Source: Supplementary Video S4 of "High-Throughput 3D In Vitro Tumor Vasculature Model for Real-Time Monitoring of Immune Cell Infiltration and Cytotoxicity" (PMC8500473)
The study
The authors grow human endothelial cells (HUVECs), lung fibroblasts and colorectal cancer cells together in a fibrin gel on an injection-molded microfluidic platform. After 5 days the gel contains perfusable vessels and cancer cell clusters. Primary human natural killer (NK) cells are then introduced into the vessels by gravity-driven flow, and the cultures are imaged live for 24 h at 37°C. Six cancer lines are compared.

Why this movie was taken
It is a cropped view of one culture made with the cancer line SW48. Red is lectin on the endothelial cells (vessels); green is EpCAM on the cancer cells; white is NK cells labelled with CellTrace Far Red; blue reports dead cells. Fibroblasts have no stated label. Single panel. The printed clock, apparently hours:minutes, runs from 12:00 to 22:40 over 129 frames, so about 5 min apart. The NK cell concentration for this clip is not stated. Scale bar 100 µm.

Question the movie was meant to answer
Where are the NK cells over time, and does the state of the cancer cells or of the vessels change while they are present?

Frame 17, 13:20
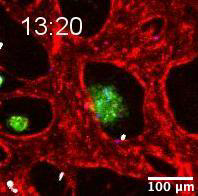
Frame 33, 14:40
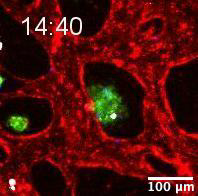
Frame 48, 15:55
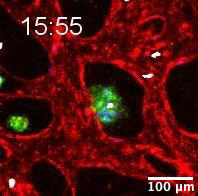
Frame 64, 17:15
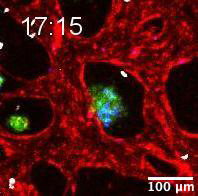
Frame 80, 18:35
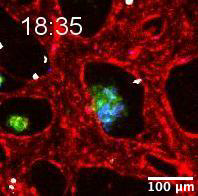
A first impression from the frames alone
Death is concentrated where the NK cell dwelt first, and is weaker where it dwelt later. Seen: one NK object lies low in the cluster around 14:30-15:00, in the middle at 15:20-15:55, at the gel-facing upper part at 16:15-16:30, and at the top margin at 16:50. Death signal becomes dense in the lower and middle parts, while the upper vessel-side part stays mostly EpCAM-positive to 22:40. Known: NK cells lose perforin and granzyme B over serial kills. Inference: one NK cell may spend most of its lytic effect on the first targets and leave less effectively armed. Alternatives are resistant upper cells, different depth, or a lower half already primed to die, since some signal was present there beforehand.

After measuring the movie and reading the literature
A killer cell's early contacts precede most death
In two tumour clusters of one culture, a natural killer cell crossing the cluster was followed by more death where it touched first than where it touched later; whether the killer was running down, or the later contacts differed in depth, duration or target, is untested.

What cannot be settled comes first. The movie is a flattened projection without a granule reporter, so neither true contact nor cause can be tested. In the central cluster, the order effect includes zero at equal delays, and 3 of 11 rotated copies of the NK path give as large an early-minus-late contrast. In LoVo only 4 of 9 killing visits show the order.

What is seen is clear. One NK cell enters the central SW48 cluster from below at about 14:25, works upward and leaves at the top near 16:55. Death dye appears beside it within minutes and fills the lower and middle cluster. By order of first contact, 0.92 and 0.98 of pixels turned positive in the first hour, then 0.64, 0.83 and 0.46; 0.14 where it never went. The true path covers more death than any rotated path, so death is local to it. EpCAM does not mark the survivors, because green hardly changes.

The lower half was not primed beforehand: for 14 hours the upper half carried more death signal. Upper cells may instead have been hard to reach or kill, since a second NK cell skimmed them at f34-39 and nothing followed for about an hour and a half.

The parent movie gives one independent case. In the top-left cluster a lone NK cell kills at the corner where it enters, then roams the rest for over an hour. About an hour later early sites had gained 79 units and late sites -1; at about three hours late sites were still no higher than unvisited ones. When new NK cells arrived, the same late sites gained 83 and then about 100. Longer late dwell (7.9 versus 6.8 frames) did not help the first NK cell. So here the targets could be killed, and that NK cell did not kill them late. It may have lost output, or passed above or below them.

In all, 2 of 2 lone killing visits agree, one being the finding itself; the wider count of 5 of 6 in that movie is mostly crowded and not independent.

The paper prints this event as Figure 5A and gives its timing, but not where within the cluster death fell or any decline. Serial killing with loss of perforin and granzyme B is established, though the nearest paper did not expect significant exhaustion within 4 hours. This is at most a new setting for known behaviour. Depth-resolved tracking of lone NK cells with a degranulation reporter, entering from different sides, would decide.

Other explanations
1. Depth or no real contact late: plausible (30%); images were z-projected for analysis. Not testable here.
2. Shorter dwell or leaving phase: contributes in the central cluster (block dwell 5.4-7.0 early, 3.4-4.0 late); does not explain the top-left visit, where late dwell was longer (7.9 versus 6.8).
3. Resistant or previously attacked upper cells: plausible for the central cluster (25%). A second NK cell at the upper-left and top at f34-39 was followed by no gain (about 1 unit by f58, 12 by f125), though the contact was brief. Against it in the top-left cluster: late-touched cells later died.
4. Lower half already primed: unlikely (10%); the upper half was bluer for 14 h before (121 versus 88 at 0 h, 37 versus 29 at 12 h). Sublethal hits from a contact at the lower-left edge (f22) remain possible.
5. More time for early sites to die: weakens the central result at equal delays; not enough for the top-left one, where late sites stayed at background for about 3 h.
6. A switch to slower killing: onset medians f43-47 early, f62-82 late in the central cluster; not supported in the top-left cluster, where late sites did not rise above unvisited ones for about 3 h.
7. Display artefact, drift or saturation: unlikely.

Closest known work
Nearest opened: PMC1828617 (passages). IL-2-activated NK cells kill about four targets in series, lose perforin and granzyme B and become less cytotoxic; suspension targets and population assays. It adds that significant exhaustion is not expected within 4 h, which is against exhaustion in a 2.5 h visit.
PMC6122987 (opened by passages): perforin secretion per cell falls with repeated stimulation on coated surfaces.
PMC12064871 (opened by passages): cites a switch to death receptors for the final kill; the original, PMC6719417, was not available.
PMC11841093 (opened by passages): single NK cells in 2D and in spheroids with endpoint granzyme B; no order-of-contact death map in the passages read.
Abstract openings only: PMC5216932 (slow FasL killing), PMC8410835 (additive T-cell hits).
Left as new: a within-visit map of contact order against death in a 3D vascularised cluster, in two visits.

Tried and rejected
Lower-half priming as main cause (rejected). Drift and saturation. EpCAM as a survival mark. General order effect across lines: not supported (S5 4 of 9). Order effect in the central cluster against rotated paths: not distinguishable, 3 of 11 rotations equal or larger. Slower late killing: not supported in the second cluster. S2 contact table: one long-lived overlap was a stationary object and the script stopped at the second threshold; used only qualitatively.

